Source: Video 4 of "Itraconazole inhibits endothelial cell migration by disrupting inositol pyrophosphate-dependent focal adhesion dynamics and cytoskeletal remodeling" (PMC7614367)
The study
The authors treat cultured human umbilical vein endothelial cells (HUVECs) and mouse embryonic fibroblasts with the antifungal drug itraconazole. They study focal adhesions, the actin cytoskeleton and cell movement, and test the role of the enzyme IP6K1 and its product 5-InsP7.

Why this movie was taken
It is the drug-treated half of a pair; Video 3 is the DMSO control. HUVECs expressing GFP (green) were plated on a glass-bottom dish and filmed live on a confocal microscope. GFP is used here to make the cells visible; it does not report actin or adhesions. Single panel. Itraconazole was 3 µM for 24 h in the paper's related experiments; the dose is not repeated for this panel. The methods give one picture per minute for 30 min, but the file seems to hold about 45 distinct frames, so exact timing is unsure. No clock or scale bar is visible in the frames supplied.

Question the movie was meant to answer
How, if at all, do the shape, edges and position of itraconazole-treated endothelial cells change over the recording?

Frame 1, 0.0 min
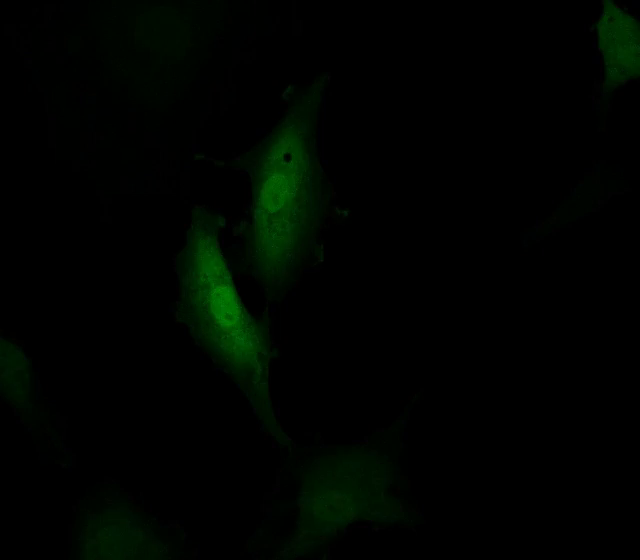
These are sparsely plated human endothelial cells, free to crawl as individuals rather than held in a monolayer. To move, such a cell normally pushes out thin lamellipodia by actin polymerisation, anchors them through integrin-based focal adhesions, then pulls its body and tail forward with actomyosin while older adhesions let go. In other work itraconazole opposes angiogenesis, traps cholesterol in late endolysosomes and lowers mTOR signalling in HUVECs (PMC6562524), and fibroblasts without IP6K1 spread and migrate less (PMC4913618). Here the question is whether treated cells still remodel their edges and relocate. Actin and adhesions are unlabelled, so their behaviour must be inferred from cell outline.

At the start the cells are attached and spread. The two central cells are elongated and tapered, and they touch or nearly touch: a thin strand rises from the lower cell's shoulder to the near tip of the upper cell. The upper cell also sends a thin, beaded process out from one flank, and the lower cell extends a long narrow process toward another neighbour, which could be a trailing tail or an adhesive contact. Free GFP fills cytoplasm and nucleus, leaving darker spots within the nuclei, probably nucleoli, and a round void beside the upper nucleus, probably a vacuole or lipid droplet. Small bright patches at the margins are probably ruffles, where folded membrane thickens an otherwise faint lamella. One frame cannot show whether these edges are active, or which end leads.

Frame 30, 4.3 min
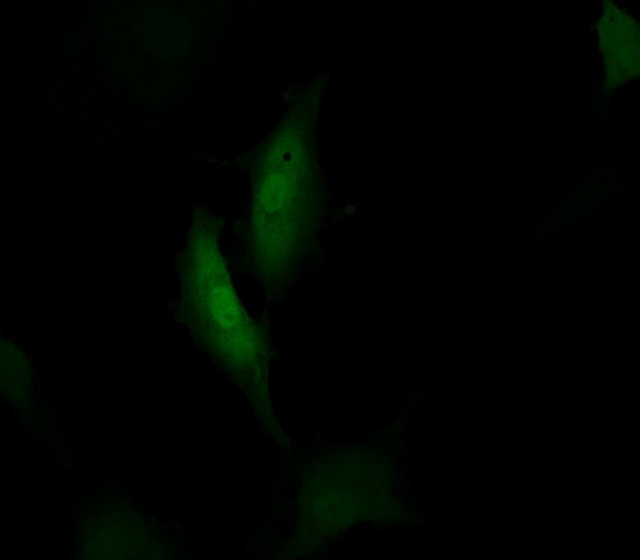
The treated cells are remodelling their edges but are not moving as whole cells. The upper cell is already drawing in its thin side process: the bright bead at its end moves toward the cell body step by step, and by 4.3 min the process has shortened by about a third of a nuclear length. Movement of the bead makes this real withdrawal rather than fading, most simply a tip that has let go of the dish and is being pulled in.

On the flank away from its neighbour, a small projection changes from a ragged patch to a short stalk with a rounded tip reaching slightly farther out, while the bright patch lower on the same flank fades by about 2.8 min. Turnover within minutes fits ruffles and small protrusions driven by local actin assembly and withdrawal, though the rounded tip could instead be a small bleb.

Both central nuclei, the dark void and the tapered ends stay essentially in place, the lower cell keeps its long process, and the strand between the two cells persists. No broad lamellipodium takes over, so neither cell shows a clear front. Stable adhesions probably hold the outlines, but endothelial cells often crawl only a micrometre or two in this time, so drug-impaired migration cannot yet be inferred.

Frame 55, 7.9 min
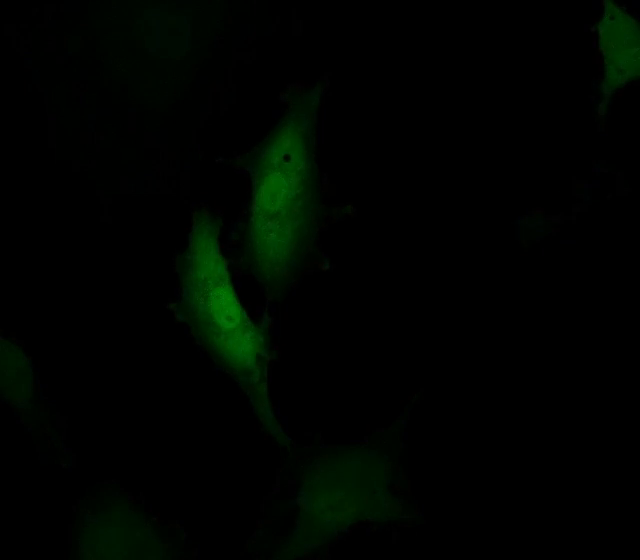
The upper cell is now drawing in its far end as well as its side process, while small protrusions go on reshaping elsewhere. The tapered far tip pulls back by about a sixth of a nuclear length and becomes blunter, and the side process shortens a little further before slowing. Release of adhesions at both tips with actomyosin pulling would explain this.

On the flank away from its neighbour, the stalk persists but its rounded tip becomes smaller and ragged, and a second projection grows by about 6 min from the margin where the earlier bright patch had faded, becoming clearer by 7.9 min. The lower cell also develops a more distinct spike on its outer margin, level with the nucleus. A stalk lasting several minutes makes a simple bleb, which usually swells and retracts within a minute or two, less likely than an actin-supported protrusion or an adherent retraction fibre.

The largest change is in a very dim elongated structure in the open area beyond the upper cell, probably another cell or its process: it loses most of its length between about 5 and 8 min and collapses to a compact patch at one end. A tail snapping free would do this, but its signal is close to the detection limit. Both central nuclei and the lower cell's long process hold their places, so these two cells show local withdrawal and scattered protrusion with no dominant front.

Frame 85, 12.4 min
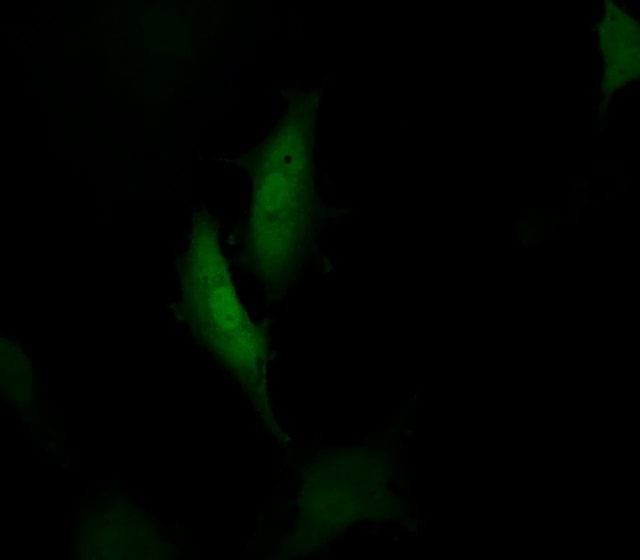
The two central cells lose their contact in this interval. The thin strand from the lower cell's shoulder to the upper cell's near tip narrows at about 9 min and can no longer be followed by 10.6 min, leaving a dark gap and a short stump on the lower cell. An adhesive contact or retraction fibre that let go, with the lower cell pulling in its stump, would explain this.

The upper cell keeps redistributing activity around its edges. On the flank facing its neighbour, a small projection emerges by about 9 min and then brightens, probably as actin assembly folds or thickens the membrane there. On the opposite flank, the older stalk loses its distinct tip, while the lower projection brightens and rounds into a hook by about 10 min. Its far end pulls back again until about 10 min and is left blunt and two-cornered, then stops. The thin side process pauses at its shortened length and looks clearer, without growing back.

The lower cell's long process narrows, shortens slightly and gains a bright spot at its tip from about 10 min. Cytoplasm gathering at a withdrawing tail that is still attached would explain this, though a small ruffle could too. A dark slit at the process's base may be a thinned region or a vacuole. Both nuclei stay put.

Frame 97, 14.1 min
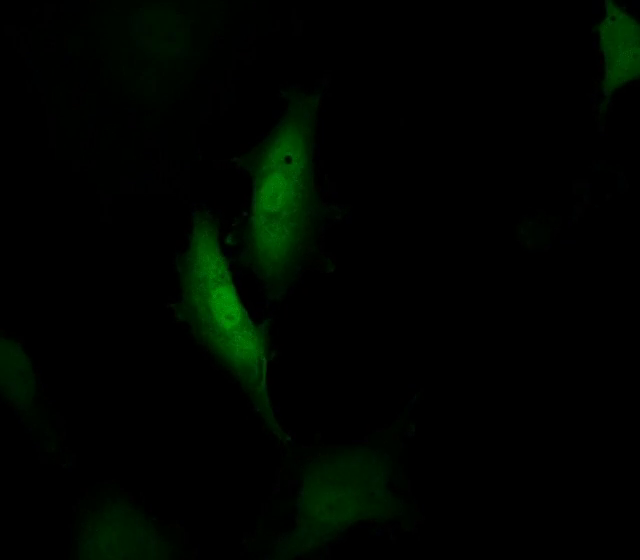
The upper cell resumes withdrawing its thin side process while building up the margin just below it, facing its neighbour. After several minutes without shortening, the process loses about a quarter of a nuclear length in under two minutes, leaving little more than its tapered base. Renewed detachment of its tip and actomyosin pulling would explain this. Thinning or focus is a weaker explanation, because the tip itself moves inward and thin edges elsewhere remain visible. All cells in the field, even those far out of focus, brighten together from about 13 min, so the general brightening is optical rather than a change in GFP or cell thickness.

On the same flank, the bright projection persists, and small spots appear above it by 13.8 min, lining a faint fringe toward the cell body. This probably marks a thin lamella whose rim is ruffling, too faint in GFP to show fully.

The slit at the base of the lower cell's process persists with a brighter outer rim, making a fleeting thin spot less likely; a vacuole or a gap beside a folded edge remains possible. That process's tip stops shortening, the two central cells remain separated, and both nuclei hold position, so edge turnover still produces no net travel.

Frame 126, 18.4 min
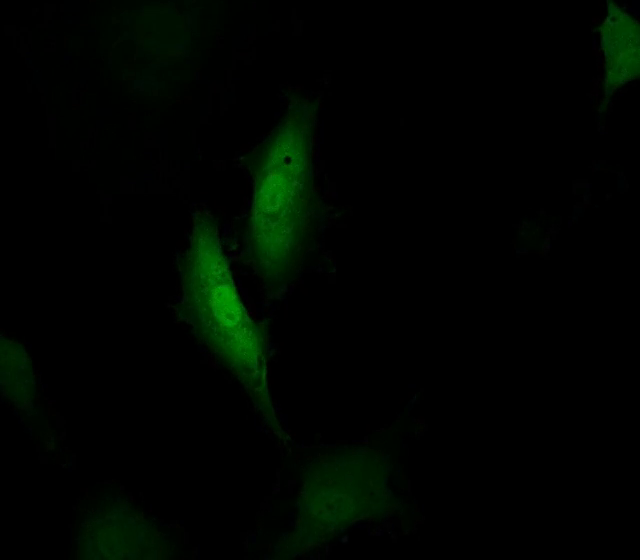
The upper cell's protrusive episode facing its neighbour is subsiding. The bright projection is compact until about 15.6 min, then dims and spreads into a faint curved rim, and the small spots above it disappear. A ruffle flattening or folding back as local actin assembly slows would explain this, as would the lamella's rim being drawn in. The thin process higher on that flank is pulled in a little more and then stays a short stub with a bright end, as expected if its cytoplasm has gathered at the withdrawn tip.

At the base of the lower cell's process, the slit's bright rim breaks up and the single gap becomes smaller, irregular dark areas by 18.4 min. That favours a folded edge or cytoplasm rearranging around it over one stable vacuole.

On the upper cell's opposite flank, the lower projection loses about a third of its brightness after 16 min, while the stalk above it hardly changes. A focus shift should dim both, so this is probably a local thinning or flattening of one ruffle. Both nuclei and the lower cell's tail stay put: the cells still show no net travel.

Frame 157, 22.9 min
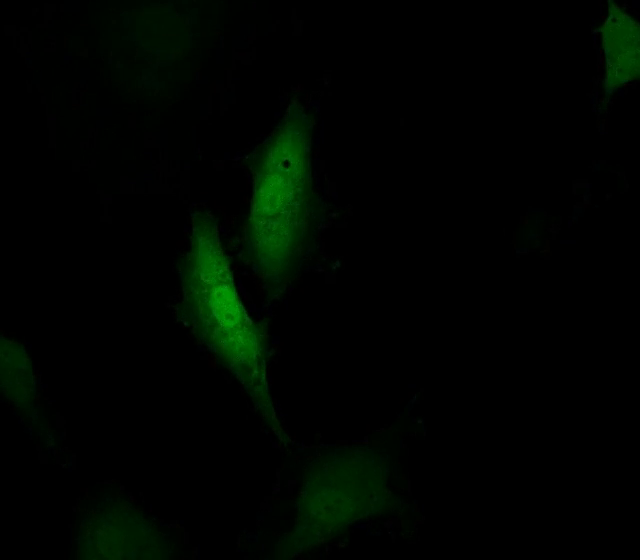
The upper cell now appears to be drawing in the end farthest from its neighbour. Its blunt, two-cornered tip narrows stepwise to a single point from about 20.6 min, and the dark void shifts slightly toward the nucleus while reference features in other cells hardly move. Actomyosin contraction as adhesions at the corners release would explain both, making this end a candidate rear. The stub of the thin process shortens further, supporting lasting withdrawal, and the ruffle facing the neighbour dims to a faint trace.

On the opposite flank, the lower projection brightens again from about 19 min, so its earlier fading was partly reversible or due to focus. The lower cell gains a small bright spot beside its outer spike by 22.2 min, probably a fresh ruffle, while the gaps at the base of its tail become smaller and less distinct, as expected if cytoplasm or a fold is refilling them.

The opposite end of the upper cell does not clearly advance, and the nuclei barely move, so this is local shortening rather than established migration.

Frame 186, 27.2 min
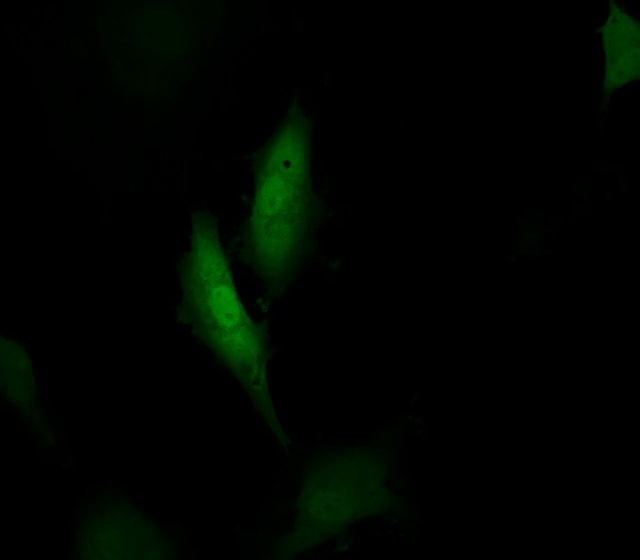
The upper cell starts a new protrusive episode at the end nearest its neighbour, opposite the end it had been drawing in. Its near tip pushes a small finger into the gap by about 25 min, and this becomes a spotted patch from about 25.7 min that is clear by 26.5 min, probably a ruffle folding as actin assembles under the membrane. The patch is continuous with the upper cell's tip, while a dark gap still separates it from the lower cell's shoulder, so it belongs to the upper cell. It points toward the place where the two cells were joined earlier.

Higher on the upper cell, the stub of the old process is drawn almost flush with the flank, completing its withdrawal, while a small projection emerges beside the nucleus by 26.5 min. The lower cell loses the bright spot beside its outer spike, and that margin becomes more rounded, so that ruffle was short-lived.

Shortening at one end and ruffling at the other hint at a front-rear axis, but the far tip withdraws little further and the void and both nuclei barely move. Productive migration is still not shown.

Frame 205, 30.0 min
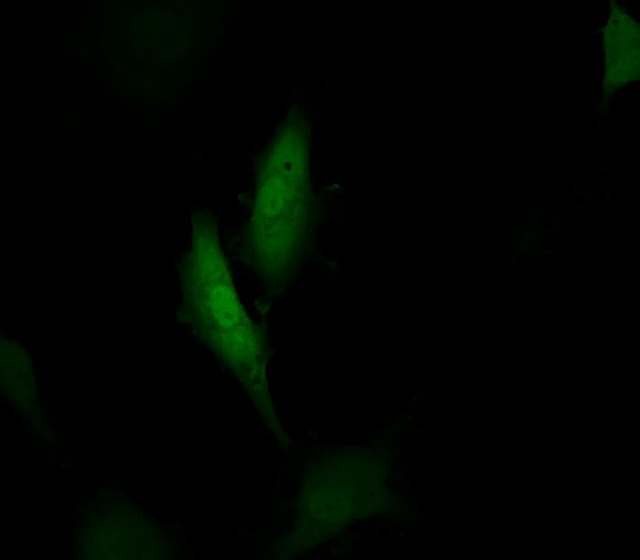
The upper cell ends the recording by protruding from both flanks at about the level of its nucleus and from its near tip. On the flank away from its neighbour, a thin stalk appears by about 28 min and lengthens to a bright tip by 30.0 min as the older stalk just below it all but disappears, while the small projection on the opposite flank reaches farther out. Local actin assembly probably drives both, with the bright tip a folded ruffle. Extension in several directions weakens the front-rear axis I suggested.

The ruffle at the upper cell's near tip changes from scattered spots to a compact cup by about 28.5 min and stays joined to that tip. A faint link then fills the gap to the lower cell's shoulder by 30.0 min, so the ruffle has probably reached its neighbour and restored contact, though the link is too thin to tell touching from overlap.

The upper cell's far tip dims and seems to shorten, and the void shifts slightly toward the nucleus, consistent with resumed contraction. The upper nucleus has crept about a tenth of its own length toward the neighbour since the start; the lower nucleus and tail barely move. Over the movie, these treated cells retain active edges and shorten locally without clear net travel; this movie alone cannot show whether itraconazole causes this.

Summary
Crawling endothelial cells push their edges out by actin assembly, hold them with integrin adhesions and draw up the rear with actomyosin. These molecules are unlabelled here, so their roles are inferred from GFP-filled outlines. The treated cells kept the edge activity but did not turn it into clear travel. On the upper cell, small projections and probable ruffles appeared, brightened and faded independently on both flanks: a stalk by 4.3 min, a bright ruffle facing its neighbour at about 9-16 min, and opposed projections at 28-30 min. Its thin side process withdrew from the first minutes, paused at about 6-12 min, then shortened again to a stub by 16 min and was almost flush by 27 min. Its far end pulled back mainly between about 4 and 10 min, was left blunt and narrowed to a point after 20 min. A strand joining the two central cells was lost by about 10.6 min; from about 25 min the upper cell's near tip pushed a ruffle back into that gap and probably touched the neighbour again by 30.0 min. The lower cell kept its nuclear position and long tail, reshaping mainly its margin and tail base. Adhesions probably held both bodies in place.

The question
Treated cells changed their edges repeatedly and their shape modestly, but their position very little. At 30.0 min their outlines still overlapped about 85% with those at the start; the upper nucleus had shifted about a tenth of its length and the lower one hardly at all. In the paired DMSO movie the overlap fell to about half: one cell withdrew most of its arms, rounded and spread again, and the other advanced while losing processes on one side. The treated cells were therefore the more static pair, fitting a drug effect on whole-cell remodelling. That is two well-seen cells per movie, the timing is uncertain, brightness or focus changes in both, and starting shapes differ, so the pair suggests an effect without proving it. It says nothing about IP6K1 and 5-InsP7; in other work fibroblasts lacking IP6K1 spread and migrate less (PMC4913618), which makes the pathway plausible.

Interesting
First, the upper cell shortens at its far end early, but protrudes at its near tip only about 15 min later and by a small amount. The void moves toward the nucleus about twice as far as the nucleus itself moves, suggesting local contraction or loss of adhesion. The shortening is fairly certain, the mechanism is not. Imaging paxillin and myosin light chain, with and without low-dose blebbistatin, would test it.

Second, small projections arise on opposite flanks, with bright tips that fade. This could mean scattered Rac activity that never consolidates into one front. I am moderately sure of the pattern, but retraction fibres may contribute. The DMSO cells also ruffle in several places, so what differs may be the conversion of edge activity into large retractions and advance. LifeAct and a Rac sensor, compared with DMSO, would test this.

Third, the upper cell's dark void lasts throughout, and a smaller one is visible in a distant corner cell. Because itraconazole makes free cholesterol build up in late endolysosomes of HUVECs (PMC6562524), these might be swollen endolysosomes, or simply lipid droplets. The DMSO cells contain dark voids too, which weakens any drug link. LAMP1, filipin and neutral-lipid staining, with void counts against DMSO, would help.

